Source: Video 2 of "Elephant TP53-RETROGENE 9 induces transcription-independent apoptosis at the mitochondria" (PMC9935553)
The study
The authors express p53-R9, a naturally truncated p53 protein encoded by an elephant retrogene, in human cancer cells, mainly U2OS osteosarcoma cells with their own TP53 knocked out, and test what it does and where in the cell it goes.

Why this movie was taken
It is the mitochondrial channel of a live recording of cells expressing mCherry-tagged p53-R9. Green is MitoTracker Green, a dye that labels mitochondria. The mCherry-p53-R9 signal is shown in a companion movie and the two are merged in a third; it is not shown here. Single panel, Incucyte live-cell imaging system. The printed clock runs from 0d 0h 0m to 1d 19h 0m (43 h); with about 44 distinct frames, this is about 1 h per frame. No scale bar. The movie legend does not name the cell line; TP53-knockout U2OS is likely from the text.

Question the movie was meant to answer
How do the mitochondrial signal and the cells carrying it look over time while p53-R9 is expressed, for comparison with the position of the tagged protein?

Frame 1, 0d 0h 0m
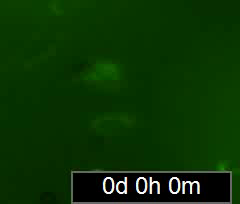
The system is a small group of human cancer cells, probably U2OS osteosarcoma cells lacking their own TP53, that carry p53-R9 tagged with mCherry. Their mitochondria normally form a network around the nucleus, making ATP and holding cytochrome c behind the outer membrane. MitoTracker Green enters mitochondria and binds proteins in the matrix, so it reports mainly where mitochondria are and how much there is, with loading partly dependent on membrane potential.

In other work, full-length p53 kills cells both by switching on genes and by acting directly at mitochondria, where it promotes BAX/BAK pores that release cytochrome c and activate caspases. p53-R9 is truncated, so the question is where it goes and whether the mitochondria and their cells change while it is present.

At the start, mitochondrial labelling is weak and uneven. One cell, or part of one, holds a compact patch of dye, while below it a faint arc may be mitochondria bordering a dark nucleus. A small bright spot lies apart from both. The dim signal could mean early dye uptake or cells out of focus. Compression hides single mitochondria and cell outlines, so neither network shape nor cell health can be judged yet.

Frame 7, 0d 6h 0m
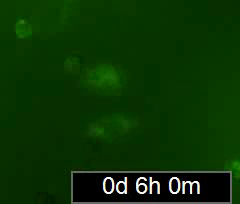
The two central cells stay in place and keep their labelled mitochondria for six hours, with no sign that either rounds up or fragments. In the lower cell the arc becomes a fuller ring around a dark centre, which supports mitochondria surrounding a nucleus. Neither cell's label changes by more than about a sixth through 5 h, so slow dye uptake explains the weak signal less well. At 6 h both brighten together by about half, and a bright spot appears at one end of the lower cell. A step shared by two cells in the same hour points to focus, compression or dye loading more than to clustering in one of them. The upper cell's patch goes from wedge-shaped to broader, probably as the cell changes shape.

A small pair of bright bodies appears at 2 h, and from 3 h a small ring-shaped body shifts position hourly. A second, fainter one lies beside the upper cell at 6 h. Their size and mobility suggest loosely attached rounded cells or fragments, possibly from dying cells. In the companion mCherry recording the ring-shaped body shows no tagged p53-R9 while the fainter one does, so at least some loose bodies cannot simply be credited to the protein.

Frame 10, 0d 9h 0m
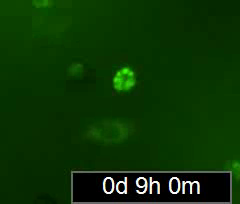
The upper cell collapses and very probably dies by apoptosis. It is still spread at 6 h, but by 7 h it has contracted into a small cluster of bright lobes, one nearly separate, and by 8 h it is a compact, beaded ball that barely changes by 9 h. This abrupt switch fits the execution phase known from other cells, in which caspases activate ROCK1 and actomyosin contraction drives shrinkage and blebbing. Mitotic rounding fits the lobes and small size less well, and no daughters appear. The brightening probably comes from labelled mitochondria packing into a smaller, thicker body; it does not show that they remain polarized or have multiplied.

The lower cell stays spread around its dark nucleus, so death is not synchronous. In the companion mCherry recording the upper cell carries more tagged p53-R9 in total, which fits a dose effect, but two cells cannot establish one and apoptotic thresholds may also differ. The lower cell's bright end dims only slightly and remains visible, so modest clustering there stays possible. This collapse makes dying cells a more plausible source of the loose bodies, but without a control p53-R9 cannot be shown to be the cause.

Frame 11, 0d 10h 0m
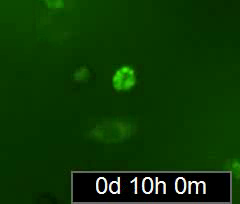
The collapsed upper cell holds its compact form for another hour, as expected once apoptotic contraction has finished. It stays in place at about the same size, with its mitochondrial label still packed around a small dark centre. The beads look slightly less distinct, but that is too small a change to show mitochondria breaking down. Two hours as a ball without dividing makes ordinary mitosis less likely, although a prolonged mitotic arrest could look similar. The retained label suggests that the cell body has not yet broken apart. Because MitoTracker Green binds matrix proteins, the label can outlast membrane potential, so it does not show working mitochondria.

The lower cell remains spread, with dim mitochondria around its nucleus and no contraction, so its neighbour's collapse has not been followed by its own. The faint body beside the dying cell shifts slightly, consistent with loose attachment and passive drift.

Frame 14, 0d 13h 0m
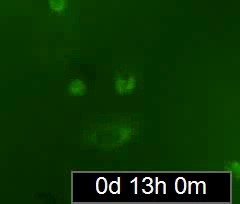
The dead upper cell abruptly loses most of its concentrated mitochondrial label, very probably because its plasma membrane fails and it passes from apoptosis into secondary necrosis. Between 10 and 11 h the bright, beaded ball becomes a dim, ragged remnant with about a third of its label, then stays notched and dim through 13 h. In the companion mCherry recording the corpse swells out a smooth, dim bubble of tagged p53-R9 at 11 h; by 12 h the bubble has almost gone and mCherry in the remnant is far lower, as expected if soluble protein escapes. In other cultures without phagocytes, apoptotic corpses become permeable, helped by caspase-cleaved GSDME (PMC8720079) and by NINJ1, which lets large molecules out (PMC10657445); which acts here is unknown. Tilt or focus alone explains this poorly, since both labels fall, a bubble forms and the neighbour does not dim. Fading without re-spreading or daughters makes mitotic arrest still less likely.

The small body beside it drifts and brightens, probably by settling or turning into focus. The lower cell remains spread around its dark nucleus. Its label is stronger from 11 to 13 h at the end opposite the earlier bright spot, so that spot was not lasting clustering; mitochondria may have shifted, or cell thickness differs.

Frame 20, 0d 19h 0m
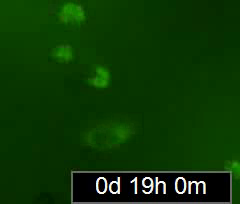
The dead upper cell has lost its grip on the substrate and now rolls as one rigid body. Its label-free notch turns steadily from facing away from the lower cell at 13 to 14 h through roughly three quarters of a turn by 19 h, and from 15 h the corpse also drifts. In other apoptotic cells, caspases cleave adhesion proteins such as FAK, so convection or stage movement could probably turn it. The notch keeps its shape, so it probably marks a region without mitochondria, such as a displaced condensed nucleus or a bleb.

The corpse's mitochondrial label rises somewhat but stays below half of what it held before 11 h, and in the companion recording its mCherry keeps falling. A tilt that reversed would restore both, so membrane failure remains the better reading, with dye bound inside the remaining mitochondria.

The small body wanders without net direction. Between 15 and 16 h it loses nearly half of its mCherry while its mitochondrial label holds, so it too probably became leaky. A larger lumpy body moves fully into view, probably another loose dead cell. The lower cell stays anchored with perinuclear mitochondria, still densest at one end, about twelve hours after its neighbour collapsed.

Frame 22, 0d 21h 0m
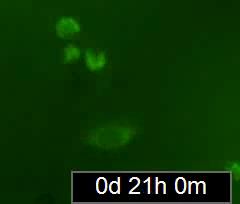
The dead upper cell and the two loose bodies are gathering into a group. The corpse moves away from the lower cell, mostly between 19 and 20 h, while the larger body steadily approaches from the far side and the small one shifts toward the corpse between 20 and 21 h. They converge from different directions while the lower cell stays put, so neither stage movement nor a uniform current, as I suggested earlier, explains this well. Local eddies or tugging by an unlabelled cell beneath could, as could sticky strands between corpses, but gaps remain and none of these is visible.

The corpse's notch completes a full turn by 20 h and then holds its direction, so the corpse may have caught on something. Its retained shape and label show it has still not broken apart.

The lower cell remains spread fourteen hours after its neighbour collapsed. At 21 h its mitochondrial label looks more even and its nucleus less distinct, perhaps because mitochondria are redistributing or focus has changed; one frame cannot decide.

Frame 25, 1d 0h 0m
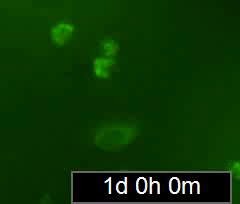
The dead upper cell and the small body now behave as a joined pair. They touch by 22 h, and over the next two hours the small body swings around the corpse while the corpse's notch turns the same way by a broadly similar angle, as expected if they are stuck together and rotating as a unit. In other cultures, apoptotic surfaces and leaked DNA can make dead cells sticky, but no strand is visible here. The larger body turns separately and the gap to the pair widens, so my gathering of three was really a pairing of two, and the corpse had not lastingly caught on anything.

Both partners keep their mitochondrial label, so neither has visibly broken apart.

The lower cell remains spread seventeen hours after its neighbour collapsed, and mitochondria again outline its nucleus at 23 h, so the evenness at 21 h was transient. At 24 h its tapered end looks blunter, perhaps an early retraction, although compression could erase so faint a tip.

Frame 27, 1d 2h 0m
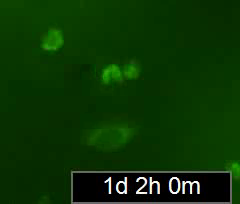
The dead upper cell and the small body stay stuck together and turn as a single unit. Over two hours the small body swings roughly a sixth of a turn around the corpse, the corpse's notch turns the same way by a similar angle, and the distance between them barely changes. That third hourly match makes chance contact unlikely, though what joins them remains unseen.

The separate larger body also turns in the same sense, judging by its bright mitochondrial rim, but faster, so gentle swirling of the medium could be driving all three. The Incucyte generally moves its optics rather than the plate, so the stage movement I proposed earlier is an unlikely cause. The corpses keep their label and have not visibly broken up.

The lower cell tapers again by 25 h and reaches slightly farther at 26 h, so my suggestion of early retraction now looks wrong. Nineteen hours after its neighbour collapsed, it remains spread with mitochondria around its nucleus, probably still adherent and alive.

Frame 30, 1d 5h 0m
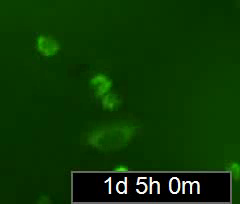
The stuck pair of dead bodies keeps turning as one rigid unit until 28 h, then stops. The small body swings roughly a fifth of a turn around the corpse from 26 to 28 h, the corpse's notch turns the same way, and their spacing hardly changes, so the bond between them holds. The pair also drifts toward the living cell, then barely moves from 28 to 29 h. It may have snagged on the substrate or on thin, unlabelled cell margin, but a gap remains and an earlier pause proved temporary.

The larger body's bright mitochondrial rim appears to shift during that same hour, which weakens my idea that one swirl drives all three; local currents and drag probably matter more.

Twenty-two hours after its neighbour collapsed, the lower cell stays spread, with mitochondria around its nucleus and a tapered end still extended at 29 h. The approaching corpses have provoked no visible rounding or retraction. Another bright body comes and goes below it, probably a loose dead cell.

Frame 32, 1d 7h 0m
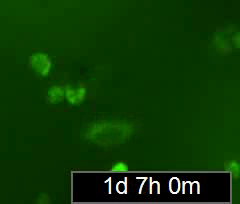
The stuck pair of dead bodies leaves its pause, first rolling up against the living cell and then away from it. By 30 h the small body swings nearly a twelfth of a turn around the corpse and comes to lie almost against the living cell's margin. By 31 h it has swung a further quarter turn and the pair has moved off sideways by more than a cell-body width. It therefore did not lastingly stick to the living cell, and whatever held the pair at 29 h was weak and temporary. The corpse's notch follows by about the same angle, so the bond survives this faster motion.

The larger body turns in the same sense, judging by its bright mitochondrial rim, and the gap between it and the pair roughly halves. That restores some support for a shared swirl, though a gap remains and they have not joined. All three keep their label, with no visible break-up.

A full day after its neighbour collapsed, the lower cell stays spread with mitochondria around its nucleus, unaffected by the near contact. Its tapered end looks slightly shorter, but similar changes have reversed before. Dim bodies, probably more floating dead cells, enter from beyond the group.

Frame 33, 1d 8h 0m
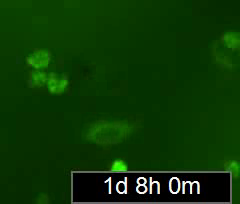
The joined pair of dead cells catches up with the larger dead body, and the three now form a cluster. The pair moves about a body width farther from the living cell while the larger body shifts much less, so the small body comes to lie almost against it. Spacing within the pair is unchanged and the small body swings slightly around the corpse, so their bond holds. The corpse's notch turns too little to test this again. Unequal speeds suggest local flow and drag; sticky dead-cell surfaces could now hold all three, but only continued movement together would show attachment. All keep their mitochondrial label, with no visible break-up.

Twenty-five hours after its neighbour collapsed, the lower cell remains spread, with mitochondria more clearly ringing its nucleus and a faint tapered end. This argues against the retraction hinted at an hour ago. A rounded body comes farther into view at the edge of the group, beside a faint arc that may be an out-of-focus cell.

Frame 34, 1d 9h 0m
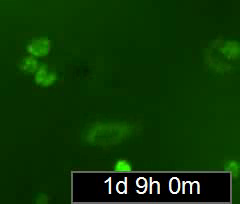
The three clustered dead bodies now move together, the test of attachment I set an hour ago. All drift farther from the living cell, and the group turns by roughly 20 to 30 degrees while the distances between its members barely change. The corpse's notch turns the same way, so the original pair still behaves as one unit. The larger body's bright mitochondrial rim keeps almost the same direction, so it may be held by a looser, pivoting contact, or a shared swirl could be carrying it alongside. One hour cannot separate these. All keep their mitochondrial label, with no visible break-up.

Twenty-six hours after its neighbour collapsed, the lower cell stays anchored, with mitochondria around its nucleus, so it still shows no sign of following into death. At the edge of the group, the faint arc looks more like a ring around a dark centre, making a spread cell with perinuclear mitochondria more plausible, while the rounded body shifts across it, probably loose above.

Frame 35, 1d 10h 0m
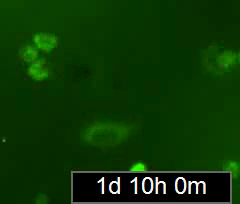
The three dead bodies now turn as one cluster, strengthening the case that all three are attached. Every pairwise line between them rotates by about 25 degrees in the same sense while their spacing barely changes, and the cluster moves farther from the living cell. The corpse's notch turns the same way. The larger body's bright mitochondrial rim seems to turn this time too, which weakens my suggestion of a pivoting contact, although that rim is hard to follow. A shared swirl would have to preserve all three distances for a second hour, so sticky dead-cell surfaces are now likelier, though what joins them is unseen. All keep their label, with no visible break-up.

Twenty-seven hours after its neighbour collapsed, the lower cell remains spread, with mitochondria around its nucleus and only slight changes at its tapered end. The very bright body below it shifts by about its own width, as a loose dead cell would. At the group's edge, the rounded body moves farther across the faint ring, so the spread cell suspected there cannot be confirmed.

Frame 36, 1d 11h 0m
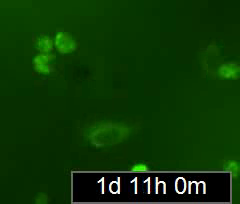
The three dead bodies hold together through a third hour of turning and a change of course, so physical attachment is now the best explanation. Each line joining two of them rotates by about 33 degrees in the same sense, while their spacing changes by only a few percent. The corpse's notch turns by about as much, and the larger body's bright mitochondrial rim seems to follow, further weakening the pivoting contact I proposed. The cluster's drift away from the living cell ends: it now moves mostly sideways and slightly closer, as passive cargo in shifting flow would. All three keep their label.

Twenty-eight hours after its neighbour collapsed, the lower cell remains spread, with mitochondria around its nucleus. A pale spot at its lower margin could be debris or a small mitochondrial clump. At the group's edge, the rounded body shifts while the faint arc stays put, supporting a separate, anchored cell there, though its dimness leaves this uncertain.

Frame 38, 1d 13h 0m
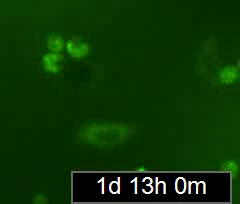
The three dead bodies stay together but almost stop turning as a unit, another sign that they are passive cargo in changing flow. They drift sideways, faster before 36 h than after, and the corpse's notch holds its direction. The original pair keeps its spacing, while the larger body swings slightly inward around it by 37 h. My case for a fully rigid cluster now looks too strong: the larger body's contact may flex after all.

That body also changes from a nearly full disc to a crescent of mitochondrial label with a dim cap. It has probably rolled to bring a mitochondria-poor region, such as a nucleus or bleb, into view, although late blebbing could look similar.

Thirty hours after its neighbour collapsed, the lower cell is slightly longer and flatter, with mitochondria still ringing its nucleus, which argues against apoptotic contraction. The pale spot is gone by 36 h, so it was probably passing debris. The faint arc at the group's edge becomes more diffuse, leaving an anchored cell there uncertain.

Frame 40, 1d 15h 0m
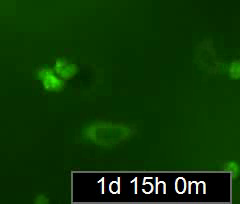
The three dead bodies stay together, but they tip and fold into a tighter clump as they drift toward the living cell, faster after 38 h than before. The small body swings roughly 60 degrees around the corpse while the larger body shifts only about 25, so my rigid-cluster reading no longer holds. Within the original pair, apparent spacing shrinks by about two fifths and the corpse's notch disappears as its mitochondrial label brightens. In the companion recording the corpse's mCherry does not brighten with it, which suggests that the small body, rich in mitochondrial label but poor in mCherry, now overlaps the corpse along the line of sight; the corpse has also rolled, since its notch is lost in both labels. The larger body changes from a crescent to two unequal lobes, which fits rolling, though late fragmentation remains possible.

Thirty-two hours after its neighbour collapsed, the lower cell is slightly shorter but still spread, with mitochondria clearly ringing its nucleus, so it shows no apoptotic contraction. Its summed mitochondrial label is now roughly three times that at the start; dead bodies brightened too, so continued dye uptake is likelier than new mitochondria. At the group's edge, the faint arc stays put and looks more ring-like as the rounded body moves away, renewing support for an anchored cell there.

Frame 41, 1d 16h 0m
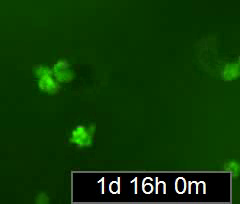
The lower cell collapses too, very probably by apoptosis, about 33 hours after its neighbour. At 39 h it is still spread, with dim mitochondria ringing its nucleus; by 40 h it is a compact, very bright cluster of lobes with no dark nuclear centre. The neighbour made the same switch within one frame, so both fit a long wait followed by rapid, caspase-driven contraction; spread shape an hour earlier clearly gave no warning. Mitotic rounding remains possible until later frames exclude division, though the irregular lobes fit it less well. Packing of labelled mitochondria probably explains the brightness.

The collapsed body lies around and just beyond the formerly mitochondria-dense end, suggesting the opposite end released first. A dim lobe on its side could be a mitochondria-poor bleb or a retracting remnant.

Both central cells have now collapsed, consistent with delayed p53-R9 toxicity, but dye, light or culture stress could contribute. The three dead bodies stay together with only minor drift and turning.

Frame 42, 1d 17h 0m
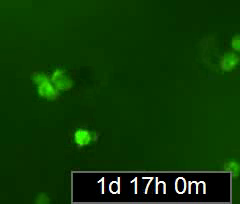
The lower cell completes its collapse, drawing its irregular lobes into a smaller, nearly round ball packed with mitochondrial label. Its neighbour also went from lobes to a compact ball within about an hour, so the two cells probably ran the same apoptotic program more than 30 hours apart. In other cells, the actomyosin contraction that drives blebbing gives way to a quiet, condensed body as ATP runs down and caspases dismantle the cortex, which could explain the smoother outline, though signal saturation may hide remaining beads. The round shape alone would suit mitosis, but a mitotic cell keeps its volume, so this shrinkage favours death; no daughters are visible yet.

A dim lobe still sits against the ball, now lower on its side, so it is probably a mitochondria-poor bleb or remnant still attached.

The three older dead bodies drift together toward the new corpse with little turning. They keep their label, and the larger one's two lobes have not separated.

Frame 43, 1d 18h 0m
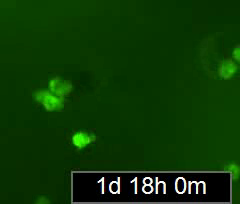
The newly dead lower cell stays a compact, intensely labelled ball two hours after it collapsed. It neither re-spreads nor yields daughters, which further weakens mitosis, though a prolonged mitotic arrest would still look similar. The ball moves by only a fraction of its width, so a few adhesions may still hold it. Its dim side lobe moves with it and now joins it through a short taper, making an attached bleb or remnant likelier than passing debris. The retained label gives no sign of break-up, but it does not show that the mitochondria still work.

The three older dead bodies turn as a unit again, by roughly 25 to 30 degrees, while drifting about a body width closer to the new corpse. The larger body's lobes turn the same way without separating. Spacing changes only modestly, so their contacts probably still hold while allowing some flexing; they have not reached the new corpse.

At the group's edge, the faint arc stays put as the rounded bodies shift, again favouring an anchored cell.

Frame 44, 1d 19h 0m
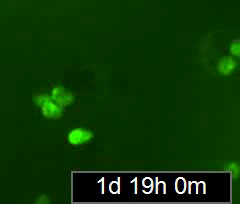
The newly dead lower cell changes shape again, as its ball and dim side lobe merge into one teardrop. The lobe is now broad and brightly labelled, so "mitochondria-poor bleb" no longer fits; it is very probably part of the same cell. Mitochondria and cytoplasm may have been squeezed into it through a widening neck, or the corpse may have rolled to show a fuller side. In the companion recording the teardrop is still filled with mCherry, so its plasma membrane has probably not yet failed; the first corpse lost most of its mCherry four to five hours after collapsing, and this one is only three hours in. There is neither re-spreading nor a pair of equal daughters, so apoptosis remains the best reading.

The three older bodies stay together, turn back by about 15 degrees and narrow their gap to the new corpse by roughly a third without touching it. At the group's edge, the faint arc again stays put.

Over 43 h, both central cells thus went from a long spread state to abrupt collapse, about 33 h apart, and the first corpse kept part of its mitochondrial label after leaking. Both carried mCherry-p53-R9, which fits delayed, cell-to-cell variable toxicity, but several dead bodies show no mCherry, so only a control could link the deaths to the protein.

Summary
Mitochondria in these cancer cells, probably TP53-knockout U2OS, surround the nucleus, supply ATP and hold cytochrome c. In other work, permeabilising their outer membrane releases cytochrome c and activates caspases, which drive contraction and detachment. Both central cells followed a course that fits this: a long spread state, then abrupt collapse. The upper cell contracted between 6 and 7 h and was a beaded ball by 8 h. Between 10 and 11 h it lost about two thirds of its mitochondrial label; the companion mCherry recording shows a bubble of tagged protein at 11 h and heavy loss by 12 h, so it very probably passed into secondary necrosis. From about 13 h the corpse turned and drifted. It paired with a small body by 22 h, brushed past the living cell at 30 h without sticking, and a larger body joined by about 33 h. The three stayed together, later folding into a tighter clump. The lower cell kept a dim perinuclear mitochondrial ring through 39 h, collapsed by 40 h, rounded by 41 h and became a teardrop at 43 h, still holding its mCherry. Neither cell re-spread or produced visible daughters. Apoptosis is very probable, but no caspase or cytochrome c marker confirms it.

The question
Partly answered. The frames at 19, 31 and 37 h show the spread lower cell with dim mitochondria around its nucleus. Those at 7 to 8 h and 40 to 43 h show label packed into small bright bodies as each cell collapses. In the lower cell the summed label hardly changes across the collapse, so compaction explains the brightening. Before that, its label rises slowly, about threefold over 39 h. Dead bodies brighten too, so continued dye uptake is likelier than more mitochondria. No abrupt mitochondrial change precedes collapse, although single mitochondria and subtle fragmentation are unresolved. In the companion recording mCherry-p53-R9 fills the cytoplasm of both cells around the nucleus, overlapping the mitochondrial zone, but it is saturated and too coarse to place the protein on mitochondria. The companion confocal stacks, which include an mCherry-only cell, suit that question better. This movie cannot show that p53-R9 causes death: there is no live control, several dead bodies show no mCherry, and only two cells can be followed from spread to collapsed.

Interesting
First, neighbouring cells collapse about 33 h apart, each within one frame. The timing is clear; the cause is not. The cell with more total mCherry died first, which fits a dose effect, but differences in BCL-2-family thresholds could also set the delay. Tracking mCherry and a caspase-3/7 reporter in many cells, with mCherry-only and BAX/BAK-knockout controls, would test this.

Second, the first corpse leaks most of its mCherry four to five hours after collapse, yet part of its mitochondrial label lasts to the end, about 32 h more. The small body likewise loses mCherry at 15 to 16 h while keeping its mitochondrial label. I am fairly sure of this difference; it probably means that soluble protein escapes while dye bound to matrix proteins stays. GSDME and NINJ1 promote such permeability in other cells (PMC8720079, PMC10657445). A membrane-impermeant DNA dye would time membrane failure, and knocking out each protein would test its role; TMRM would show when potential is lost.

Third, dead bodies join and move together, with flexible contacts. Attachment is likely, but its basis is a guess: leaked DNA, exposed phosphatidylserine or remaining adhesion proteins. Phase imaging, DNA staining, DNase or annexin V blocking could separate these.

